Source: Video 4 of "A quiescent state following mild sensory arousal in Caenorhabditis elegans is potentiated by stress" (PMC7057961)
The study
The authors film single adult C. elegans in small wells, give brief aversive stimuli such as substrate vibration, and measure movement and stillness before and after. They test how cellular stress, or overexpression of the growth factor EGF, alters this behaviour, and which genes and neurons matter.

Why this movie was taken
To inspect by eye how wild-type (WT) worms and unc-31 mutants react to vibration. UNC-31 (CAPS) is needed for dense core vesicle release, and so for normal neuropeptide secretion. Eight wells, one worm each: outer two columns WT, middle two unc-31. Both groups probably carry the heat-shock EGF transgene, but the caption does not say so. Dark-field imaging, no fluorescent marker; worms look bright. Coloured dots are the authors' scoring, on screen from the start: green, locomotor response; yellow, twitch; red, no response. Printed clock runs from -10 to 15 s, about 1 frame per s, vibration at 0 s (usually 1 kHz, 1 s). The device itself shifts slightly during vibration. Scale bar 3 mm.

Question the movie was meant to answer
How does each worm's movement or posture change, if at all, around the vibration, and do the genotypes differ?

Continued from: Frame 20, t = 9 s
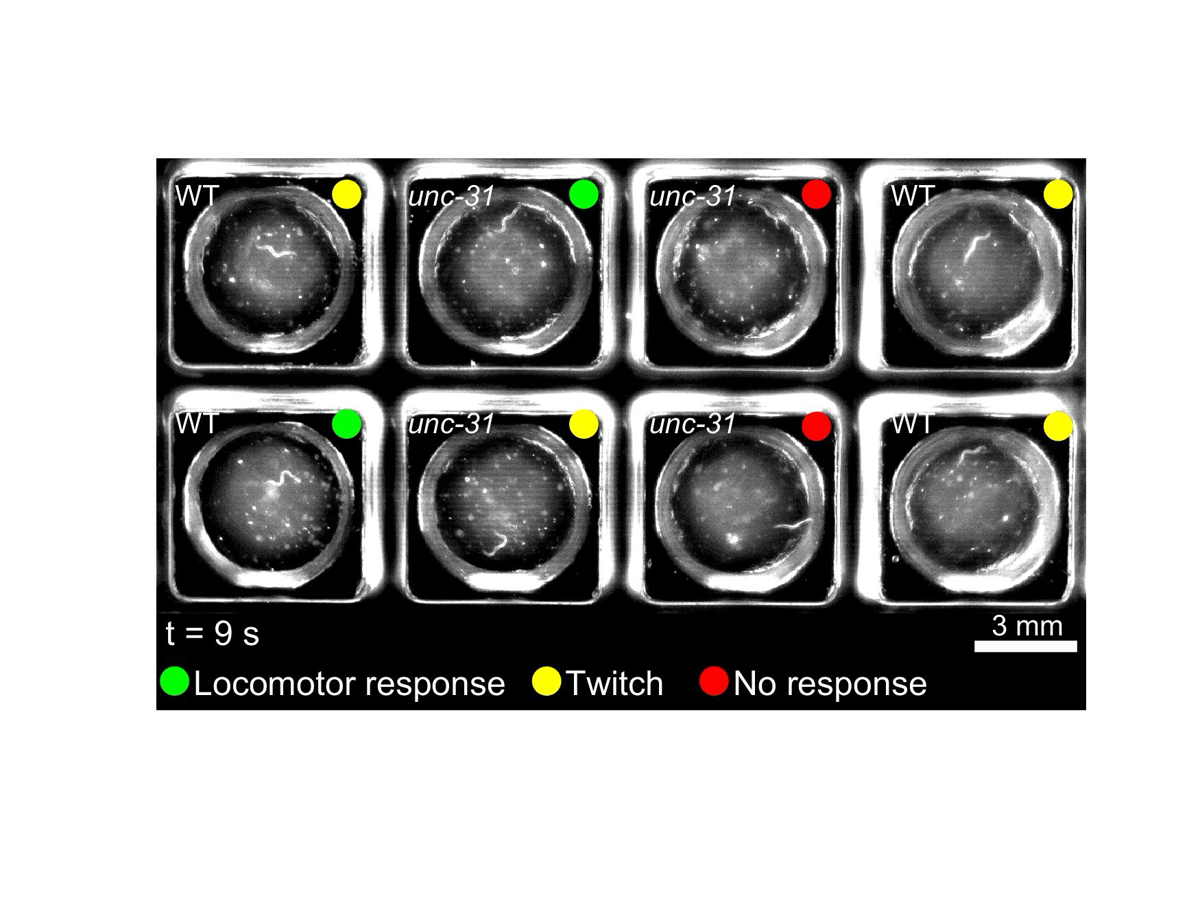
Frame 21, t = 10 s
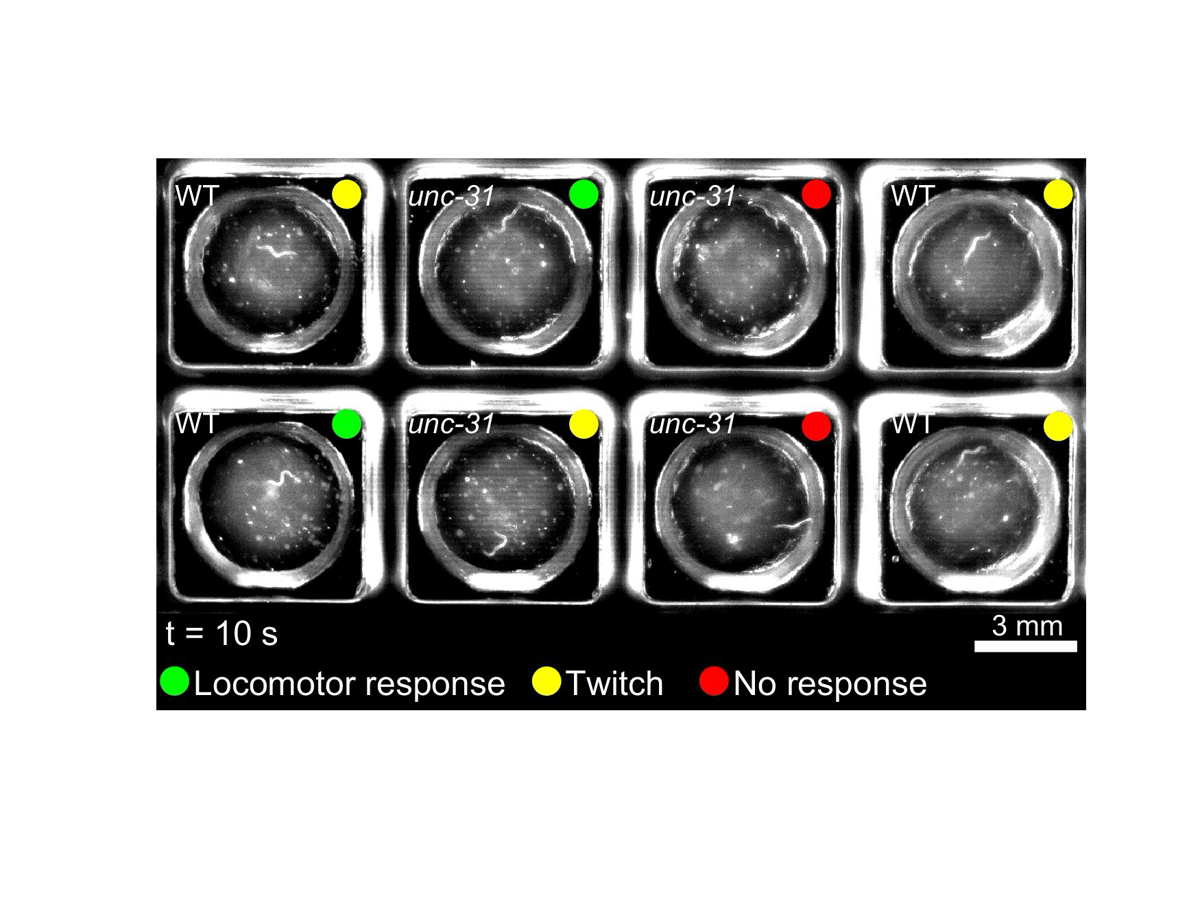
None of the worms, WT or unc-31, moves detectably over this second. The lower left WT keeps the same bends and end positions, so its crawling has not restarted, and the upper WT worms still hold the postures they took up after their brief responses. The lower right WT, scored as a twitch, is also still.

Staying in the new posture is informative: vibration moved these WT worms to a different shape, but their body-wall muscles have neither restored the old one nor begun a new bending wave. Touch input therefore seems to have produced only a transient motor output in WT, with no lasting arousal by 10 s. The unc-31 worms look just as still, but one second is too short to show creeping as slow as that of the upper left unc-31 in the preceding seconds, so this frame neither adds to nor removes a difference between genotypes.

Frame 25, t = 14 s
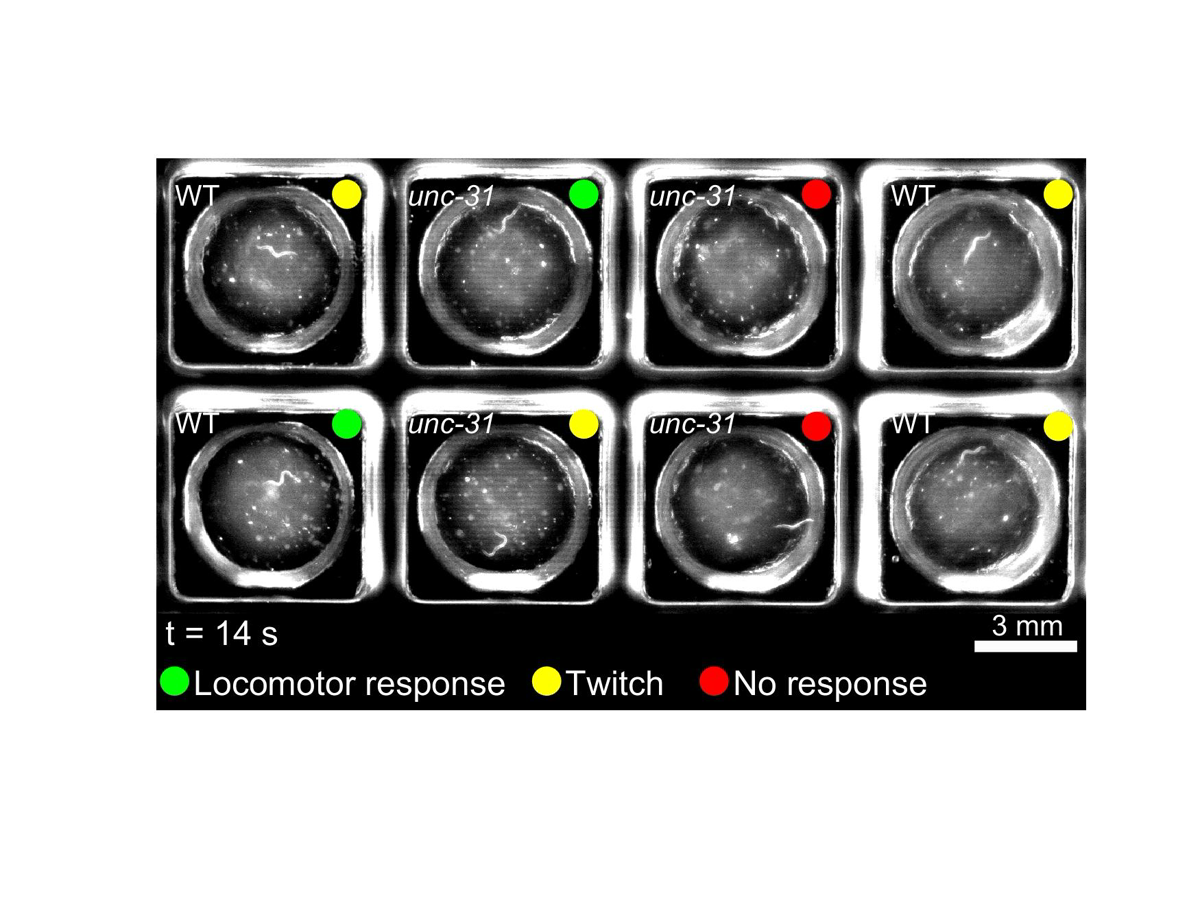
All four WT worms keep their postures and positions over these four seconds, so vibration has left no lasting locomotor drive in them. The lower left WT has held the same bends since about 4 s. Before the stimulus it and the lower right WT crept by roughly 0.1 to 0.15 mm in four seconds, so an equal drift should show here; their motor circuits now seem quieter than at baseline. That makes a brief pause less likely, and peptide-driven quiescence following the response is a plausible explanation, though the movie cannot show its cause.

The upper left unc-31 still bends its free end very slowly, a few hundredths of a millimetre, while the other three unc-31 worms hardly change. If dense core vesicle release helps to impose stillness after a response, such incomplete stopping is what its loss should produce, but one worm creeping slowly is weak evidence. Responding itself does not rise without UNC-31: the authors score all four WT as responding (one locomotor, three twitches) but only two of four unc-31. The sample is too small to settle either point.

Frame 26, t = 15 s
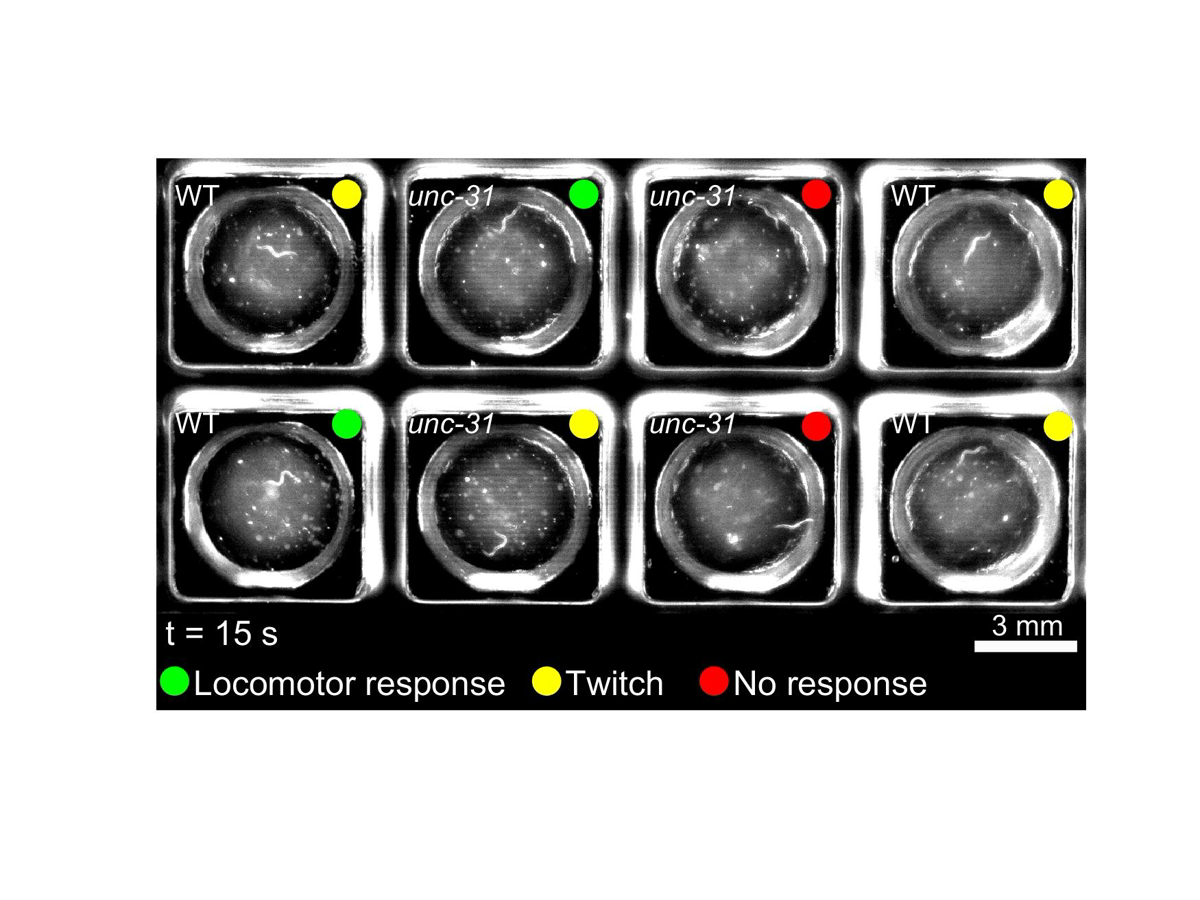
The worms end the recording inactive: no WT or unc-31 animal changes its bends or position detectably over this last second. The lower left WT, the only WT seen to crawl on after the stimulus, still holds the posture it stopped in about eleven seconds ago, so its locomotor circuit shows no sign of restarting.

In this movie, then, vibration can move a still WT worm's muscles without keeping them active. Touch input evidently still reaches the motor circuit, but the output ends within a second or two in the twitching WT worms and by about 4 s in the crawler. In other work a tap leaves worms aroused and moving faster for some time, through peptides released by touch neurons (PMC6162336), so this early stop fits a quiescent state that cuts the response short without blocking sensation, with peptides from ALA as a possible cause. Two unc-31 worms also responded, one abruptly and briefly, one by crawling slowly with creeping that outlasted the WT movements. Losing UNC-31 impairs many peptide signals, including ones that promote movement, so these four mutants neither support nor exclude an EGF-driven brake in WT.

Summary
In other work, touch neurons pass vibration to command interneurons and motor neurons, and neuropeptides set how readily muscles respond. Here, from -10 to 0 s, the lower left and lower right WT worms crept slowly along their tracks, the lower left one turning back at about -7 s. The upper left WT, upper right unc-31 and lower right unc-31 made small slow bends. The upper right WT and the two left unc-31 worms were essentially still.

By 1 s, the upper left, upper right and lower left WT worms had all slid along their bodies by roughly 0.15 to 0.3 mm, and the lower right WT had drawn in one end slightly. Two unc-31 worms responded in the same second: the upper left one withdrew from the rim, and the lower left one abruptly changed shape. The lower left WT crawled on until about 4 s; the other WT worms stopped by 1 to 3 s. All four WT then stayed motionless to 15 s, while the upper left unc-31 crept on ever more slowly. Vibration therefore produced brief motor output without lasting arousal in WT. Peptide-driven quiescence could explain this, but was not tested.

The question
The movie answers the first part well and the genotype comparison only weakly. Comparing 0 with 1 s shows three clear WT responses and one small one, two clear unc-31 responses, and no abrupt change in the two unc-31 worms scored as unresponsive. The visible movements thus agree with the authors' scores, four of four WT and two of four unc-31. The three WT twitches are brief slides or contractions largely confined to the time of the stimulus. Loss of UNC-31 does not abolish the response. After about 5 s the only worm clearly still moving is an unc-31 mutant. Four worms per genotype are too few to establish a difference in either responding or stopping.

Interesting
First, the lower left and lower right WT worms crept before vibration but were motionless after about 4 s and 1 s, while the upper left unc-31 was still creeping. A mild stimulus might actively promote stillness after the response, and peptide release might be needed for it. In the authors' companion movies, one unstressed worm kept crawling for about half a minute after vibration, and another moved for about 3 s and then lay motionless for some 15 s. The change in WT is clear, the link to UNC-31 a guess from one worm. Longer recordings with mock stimuli, in many worms with and without ALA or peptide release, would test it.

Second, the lower left WT crawled on in the direction it had been creeping since about -7 s. Vibration may have boosted an ongoing motor command instead of selecting a reversal. I am fairly sure of the direction of travel, but head and tail are unresolved. Higher magnification with calcium imaging of AVA and AVB would distinguish the commands.

Third, the upper WT worms and the lower left unc-31 kept their new postures instead of returning to the old ones. A short motor burst may reset resting posture, which is then held by low muscle tone or by friction with the substrate; since it also occurs in unc-31, normal peptide release may not be required. The persistence is clear, the mechanism a guess. Imaging muscle calcium during and after the response, or briefly silencing motor neurons, would separate active holding from passive.

